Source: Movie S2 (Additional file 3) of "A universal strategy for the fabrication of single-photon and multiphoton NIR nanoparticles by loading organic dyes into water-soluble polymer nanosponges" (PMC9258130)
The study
The authors load organic dyes into nanoparticles (NPs) of the polymer poly(styrene-alt-maleic acid) (PSMA) and test them as probes for one-photon and multiphoton imaging and for light-driven tumour therapy.

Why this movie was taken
It is part of the test of the particles for imaging in living tissue. PSMA NPs carrying the dye YI-1 (118 ppm, 100 µl) were injected into the tail vein of an anaesthetised C57BL/6 mouse, and the ear, mounted on cover glass, was viewed with an inverted multiphoton microscope (40x water-immersion objective, NA 1.15). Single panel. Red: two-photon fluorescence, the channel for the NPs. Green: second harmonic generation, a label-free signal typically given by ordered fibres such as collagen; the paper does not say what it marks here. For the matching figure the excitation is 1080 nm and the field 317 x 317 µm; the movie is presumably the same. Frame interval, and whether filming began before or after injection, are not stated; no clock or scale bar is visible.

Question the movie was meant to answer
Can red signal from the injected particles be detected in the ear, and if so, where is it and how does it change over time?

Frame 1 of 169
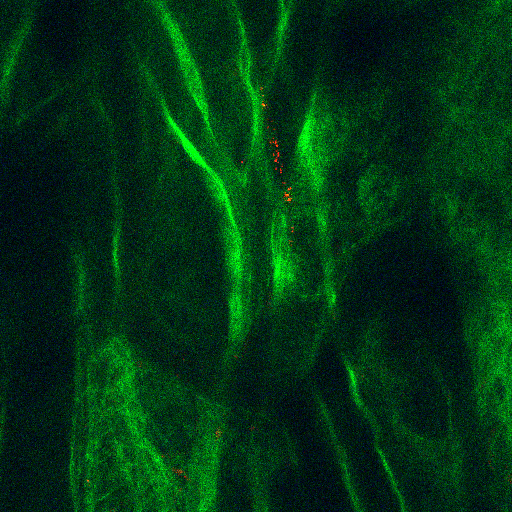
The mouse ear is a thin sheet of skin whose dermis is held together by collagen and fed by a network of small vessels. Particles injected into the tail vein reach it by passing through the heart and lungs and then out with arterial blood, normally within seconds. Particles small enough to stay suspended should then travel with the plasma, unless they leak out, stick to the endothelium or are taken up by phagocytes; in other work, liver and spleen macrophages gradually clear such particles from blood. The experiment asks whether the YI-1 fluorescence can reveal any of this.

Here the second harmonic signal shows wavy, roughly parallel strands and looser meshes, most likely dermal collagen bundles. The dark gaps lack ordered fibres and could hold vessels, follicles, fat or other cells.

Particle-channel signal is already present but sparse. Its clearest part is a broken file of puncta running between strands for roughly 100 µm and only several micrometres wide, if the field is 317 µm. That shape fits a capillary carrying a little dye, but particles held on a wall or in cells, or autofluorescence, would also fit. Fainter specks lie in the mesh. No continuously filled vessel is visible, so this may be before, or early in, the particles' arrival.

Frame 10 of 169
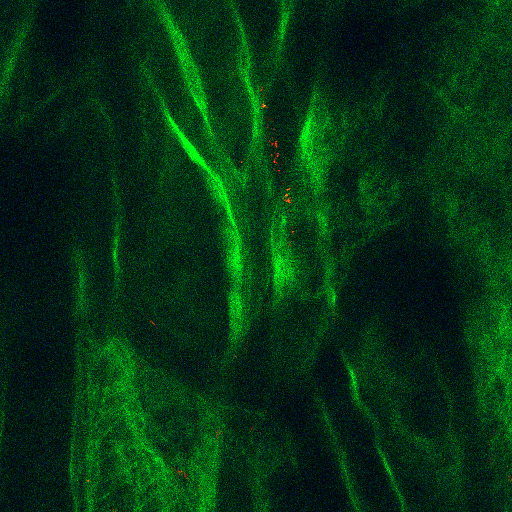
The dermis holds two kinds of signal in the particle channel. The file of puncta between the collagen strands keeps the same clusters and gaps from frame to frame, with only flicker in brightness. Particles suspended in flowing plasma should rearrange between frames, so the puncta are more likely immobile: particles stuck to a wall or held in cells, or autofluorescent granules, perhaps pigment in this black mouse strain. If filming began before the injection took effect, they would be background.

Other objects move. Faint specks come and go in the collagen-poor space beside the thin strand at frames 4 and 7, and a short oblique streak, about 6 µm long if the field is 317 µm, appears at frame 6 and again about 19 µm away in the current frame. A bright object moving during the line scan would leave such a trace. All lie in one dark band that runs down beside the thin strand and curves below the central bundle. Averaged over these frames, the band is about 20 µm wide and glows faintly above its surroundings, which suggests a vessel seen in optical section. The glow could be weak blood autofluorescence or light leaking between channels as well as dye, so it does not show that particles have arrived.

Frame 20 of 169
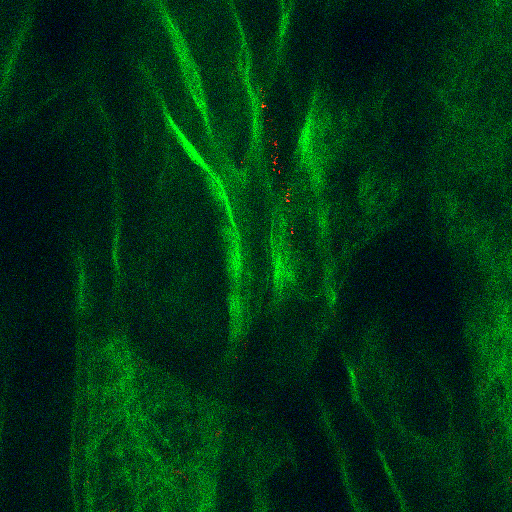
Blood is probably still carrying an occasional bright object through the vessel beside the thin strand, but there is no increase. At frame 13 a thin streak, roughly 19 µm long if the field is 317 µm, runs parallel to the fine collagen strand beside it, about 28 µm from the streak of frame 10. Two or three much fainter traces follow at frame 14, and from frame 15 to the current frame almost nothing passes. Counted over the movie so far, there is less than one object per frame, and nearly all lie inside the same dark band, which strengthens the case for a vessel there. Motion during the scan can stretch a point into a line, so the length does not give particle size or, without the scan rate, speed.

These early objects give no clear signal outside the two described channels, and in this they resemble the fixed file. They could be a few early particles, but autofluorescent granules in passing blood cells fit equally well. The file stays in place, and the band's faint glow has not risen, so there is no sign yet of a wave of injected particles.

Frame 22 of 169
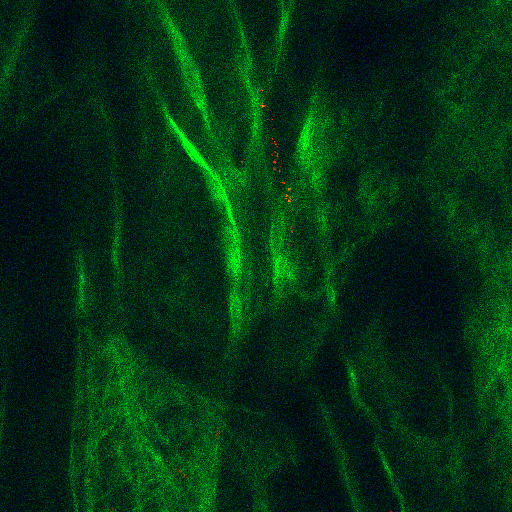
The tissue is essentially unchanged, and neither frame 21 nor frame 22 shows a clear passing streak, so the vessel beside the thin strand has been almost free of bright objects since frame 15. The file of puncta keeps its order and spacing between the strands. Individual spots brighten or fade, and the file's lower end has dimmed since the start, while the fine collagen fibrils nearby also sharpen and blur. That pairing suggests a slight shift of the ear through the focal plane, perhaps with breathing, rather than particles being gained or lost; some bleaching could add to it.

The brightest cluster gives only a few per cent more second harmonic than the collagen right beside it. Overlapping fibres or slight leakage of bright light between channels could explain that, so it does not separate autofluorescent granules from trapped YI-1 particles. The frames still give no sign of particles accumulating in this field.

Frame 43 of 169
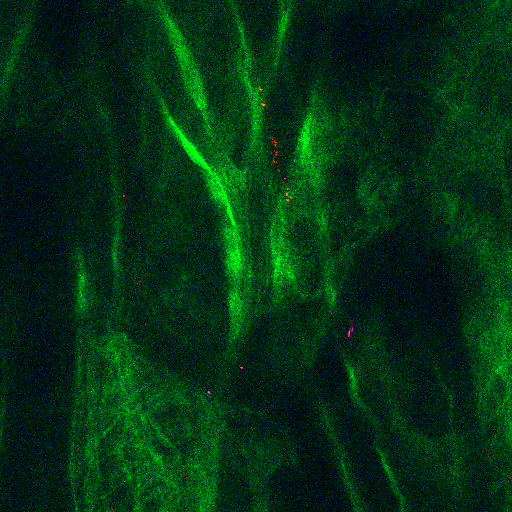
A wave of bright objects has reached the ear, most likely the injected particles or clumps of them arriving in arterial blood. The change begins abruptly at frame 23: before it there was less than one passing object per frame, and from here the average is about six, reaching ten to twelve at frames 38 to 40. One compact clump at frame 40, about 4 by 7 µm if the field is 317 µm, is brighter than anything earlier. The rise is far too large to be random variation in the early trickle.

The objects map out vessels. Most pass through the wide band beside the thin strand and below the central bundle. Others appear in places that were silent before: above and beside the file of puncta, between the paired fine strands, and along the edge of the large dark gap. In the vessel by the file they are mostly short dashes one or two scan lines high, as expected for faster flow, whereas in the wide band they are rounder spots. The file therefore lies along a vessel, as a venule-like and an arteriole-like channel running in parallel would suggest; such pairs are known in mouse ear (PMC4059650).

About three quarters of the brighter newcomers also carry signal outside the two described channels, which neither the file nor the earlier objects show at similar brightness. The arrivals are thus a different material from both, which supports YI-1 particles without proving it. The plasma between objects does not brighten evenly.

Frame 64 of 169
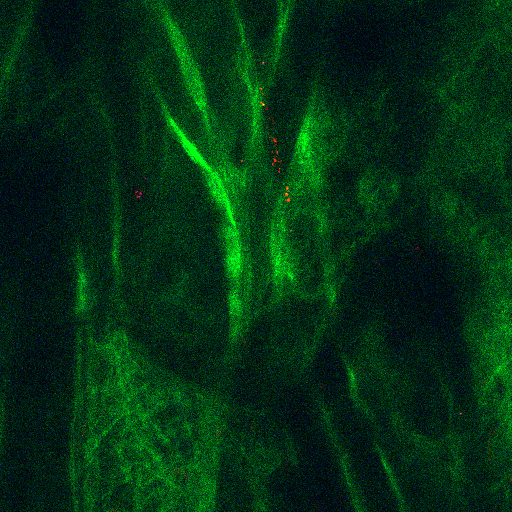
Delivery of bright objects is at its height. Between frames 44 and 64 every frame contains several, about 6.5 on average against less than one before frame 23, and their summed brightness is the highest so far. The brightest single object is a clump about 7 by 9 µm, if the field is 317 µm, which fills part of the wide vessel below the central bundle at frame 52 and is gone in the next frame. Something this size is a large aggregate, or a blood cell loaded with particles, because single nanoparticles cannot be resolved. Its sudden disappearance means that it was carried on and did not lodge.

The wide vessel beside the thin strand stays the busiest, with three or four compact objects at different points along it at frames 57 and 58. Short dashes continue above the file of puncta, at frame 48 for instance, and between the paired fine strands. The frame-to-frame jumps are too large to follow one object or read flow direction.

The latest object in the wide vessel is a dim cluster of specks about 5 µm across, which could be a loose clump or a blood cell carrying particles or autofluorescent granules. The file remains in place, and evenly dispersed dye in plasma is absent or below detection.

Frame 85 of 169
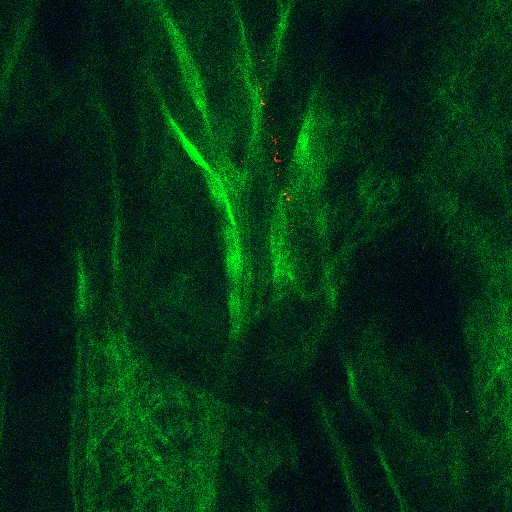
A small vessel joins the network below the central collagen bundle, because four bright objects follow the same oblique path, at frames 69, 70, 75 and 81. At frame 69 the trace bends at one point, and at frame 75 another bends at the same point and continues down beside the paired fine strands, some 65 µm in all if the field is 317 µm. An oblique branch and a lower branch therefore meet there and share one stream. At frame 70 a streak about 40 µm long covers the upper part of the oblique branch. Long traces like these arise when an object moves along with the advancing scan, but the scan direction is not stated, so flow direction stays open.

A compact clump at frame 75, farther down near the paired strands, is almost gone by frame 76, so it too was passing. At frame 67 a dim cluster like that of frame 64 lies farther along the wide vessel, consistent with traffic there.

Delivery is easing slightly, to about five objects per frame, which is still many times the rate before frame 23. The current frame has only isolated specks. Nothing newly bright stays put in the tissue, and plasma shows no even label, while the fixed file persists.

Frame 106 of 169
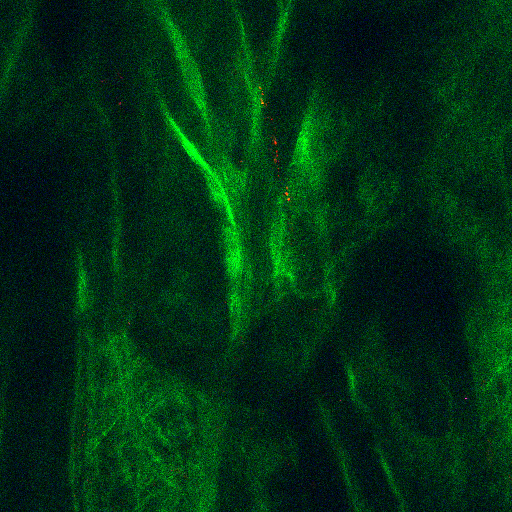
The supply of bright objects through the ear's small vessels is falling. The average drops to about four per frame, from about 6.5 at its height, though it stays well above the trickle before frame 23. Fewer particles left in blood, or fewer large clumps, would both do this; in other work phagocytes of liver and spleen remove such particles, but the movie cannot show where they go.

Individual passages are still strong. At frame 97 an oblique streak nearly 25 µm long, if the field is 317 µm, with further specks beside it, lies in the wide vessel where it curves below the bundle, and at frame 101 a broader one lies close to the same place. At frame 89 eight objects appear in several vessels at once, including an oblique streak near the paired fine strands, while frame 99 has only a few faint ones. In the wide vessel, spots lie at the lower end of the thin strand in frame 89, midway in frame 103 and near its upper end now, but these are probably different objects.

The file's lower end has faded strongly and the collagen mesh shows slightly different fibres, so a small focal shift, perhaps with bleaching, is likely. Neither wall build-up nor leakage into the tissue is visible.

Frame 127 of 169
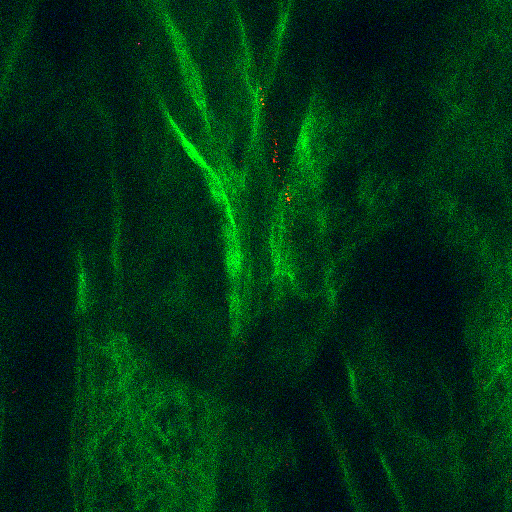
Blood is delivering fewer bright objects, about 3.4 per frame, roughly half the rate at the height of the wave. The brightest is a narrow streak about 10–15 µm long, if the field is 317 µm, at frame 111. It lies well away from the wide vessel, beyond the central bundle on the side of the large dark gap, where brief objects have appeared before, so a fine capillary probably runs there. Single compact spots lie in the wide vessel at frame 113 and higher in that space now.

Beside the collagen at the far edge of the large dark gap, a spot at frame 106 is absent at 109, and another appears about 3 µm away at 113. Many earlier objects have crossed that same line, so two objects in one capillary explain this better than one held granule moving through focus. Beside the thin strand, a dim speck group at frame 117 has a fainter counterpart about 4 µm away at 120; it may be a slowed cell or clump, but is too weak to call adhesion.

The stationary signal is fading, not growing. Puncta in the collagen mesh have lost about a third of their brightness since frame 1, with little loss of second harmonic signal, which suggests mostly bleaching. That fits background granules or particles held from the start, and speaks against new particles collecting on them.

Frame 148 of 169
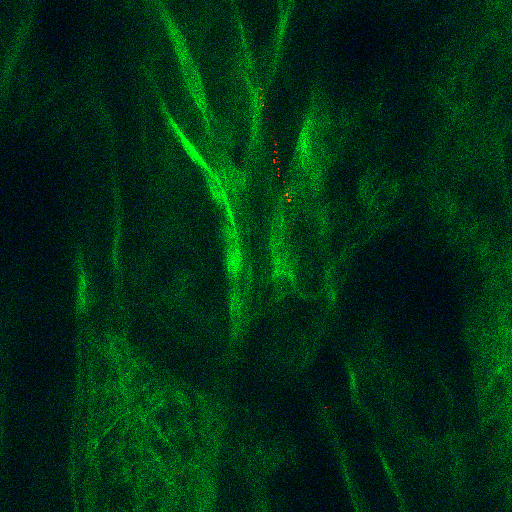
Blood now delivers bright objects only sparsely, about two per frame, a third of the rate at the height of the wave but still above the trickle before frame 23. The spot high beside the thin strand at frame 127 is gone by frame 131. A looser cluster, about 15 µm across overall if the field is 317 µm, lies in the wide vessel below the bundle at frame 140, and a compact spot appears at frame 145 and is gone in the current frame. The spot at frame 145 also carries signal outside the two described channels, like most objects since frame 23.

The vessel near the paired fine strands is still in use. A spot lies close to one strand at frame 131, and a short dash now sits near that strand's upper end, about 45 µm away. These are more likely separate objects than one slow traveller.

The decline is not simply lost focus, because the second harmonic signal has fallen by only about a tenth since frame 1. It fits gradual removal or dilution of the brightest particles in blood. The fixed file keeps its clusters and gaps, and there is still no detectable accumulation, leakage or evenly filled vessel.

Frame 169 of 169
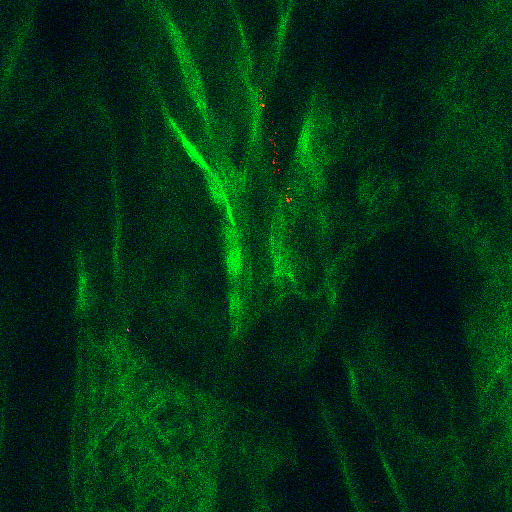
Blood is still carrying isolated bright objects through the ear as the movie ends. They average about two per frame, as in the previous stretch, so traffic has settled at roughly three times the trickle before frame 23 and has not returned to it. A tail of particles probably remains in circulation.

The mapped vessels are still in use. At frame 157 a bright compact spot lies high beside the thin strand and a short streak lies where the wide vessel curves below the bundle. At frame 162 a bent oblique streak about 20 µm long, if the field is 317 µm, takes the same oblique branch as those of frames 69, 70, 75 and 81, and is gone by frame 165. Single spots also come and go in the wide vessel at frames 155 and 159 and again now.

The fixed file keeps its pattern to the end, though dimmer than at the start, fitting autofluorescence or particles held before filming began. Tissue outside the vessels is no brighter than in the first frames, so neither leakage nor accumulation is detectable. The first 22 frames serve as a quiet baseline, against which the passing objects are best explained as YI-1 particles or clumps, although without spectra or an uninjected control labelled or autofluorescent cells cannot be excluded.

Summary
Mouse ear skin is a collagen-rich sheet threaded with small vessels, and particles injected into the tail vein reach it in arterial blood. The second harmonic strands and meshes, most likely dermal collagen, stay in place throughout, with slight focal shifts. A file of puncta about 96 µm long (if the field is 317 µm) lies between strands at frame 1 and keeps its pattern to frame 169 while dimming. For the first 22 frames fewer than one bright object per frame passes, almost all in one collagen-poor band. At frame 23 the number jumps, to about six per frame on average and ten to twelve at frames 38 to 40. Delivery peaks between frames 44 and 64, including a clump about 7 by 9 µm at frame 52, then declines to about two per frame at the end. Summed over the movie, the objects draw a vessel about 20 µm wide beside the thin strand that curves below the central bundle, an oblique branch that joins a lower one (streaks at frames 69, 70, 75, 81 and 162), and finer vessels elsewhere. Neither accumulation nor leakage is visible.

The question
The movie largely answers it. Red signal that is probably from the injected particles is detectable in the ear, inside small vessels: over 85% of passing objects lie along a few routes covering about a fifth of the field. It arrives abruptly at frame 23, peaks within about 40 frames and falls to about a third of its peak, still above the early level. The quiet first frames act as a baseline, and the companion movie (PMSA-242 particles) also stays quiet at first and then shows bright objects from about frame 32 on. Plasma never brightens evenly: the wide vessel's faint glow is present from frame 1 and does not rise when passing objects are excluded. What is seen is therefore large or bright particles and clumps, not dispersed dye. The stationary puncta predate the wave and only fade, so they are not evidence of delivery. Without spectra or an uninjected control the identity of the objects is inferred, and without the frame interval arrival and clearance cannot be timed.

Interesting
First, about three quarters of the brighter objects after frame 23 carry signal outside the two described channels, while equally bright puncta in the file and the few objects before frame 23 do not. This suggests two sources: particles with broad or strong emission, and autofluorescence in the file and some blood cells. Confidence is moderate; emission spectra at the same site before and after injection would test it.

Second, the file lies along a vessel in which passing objects appear as dashes one or two scan lines high, as expected for faster flow, whereas the wide vessel shows rounder spots. This could be an arteriole beside a venule, a pairing known in mouse ear (PMC4059650), with autofluorescent granules in or along the faster vessel's wall. Confidence is low, because only a few objects were measured in the fast vessel; line scans and staining for endothelium, smooth muscle and macrophages would test it.

Third, the passing objects are often several micrometres across. They could be particle aggregates formed in blood, or leukocytes that have taken particles up, and the decline could be capture by liver and spleen, dilution or trapping of large clumps elsewhere. Confidence is low; labelling leukocytes and plasma separately and sampling blood over time would distinguish these.

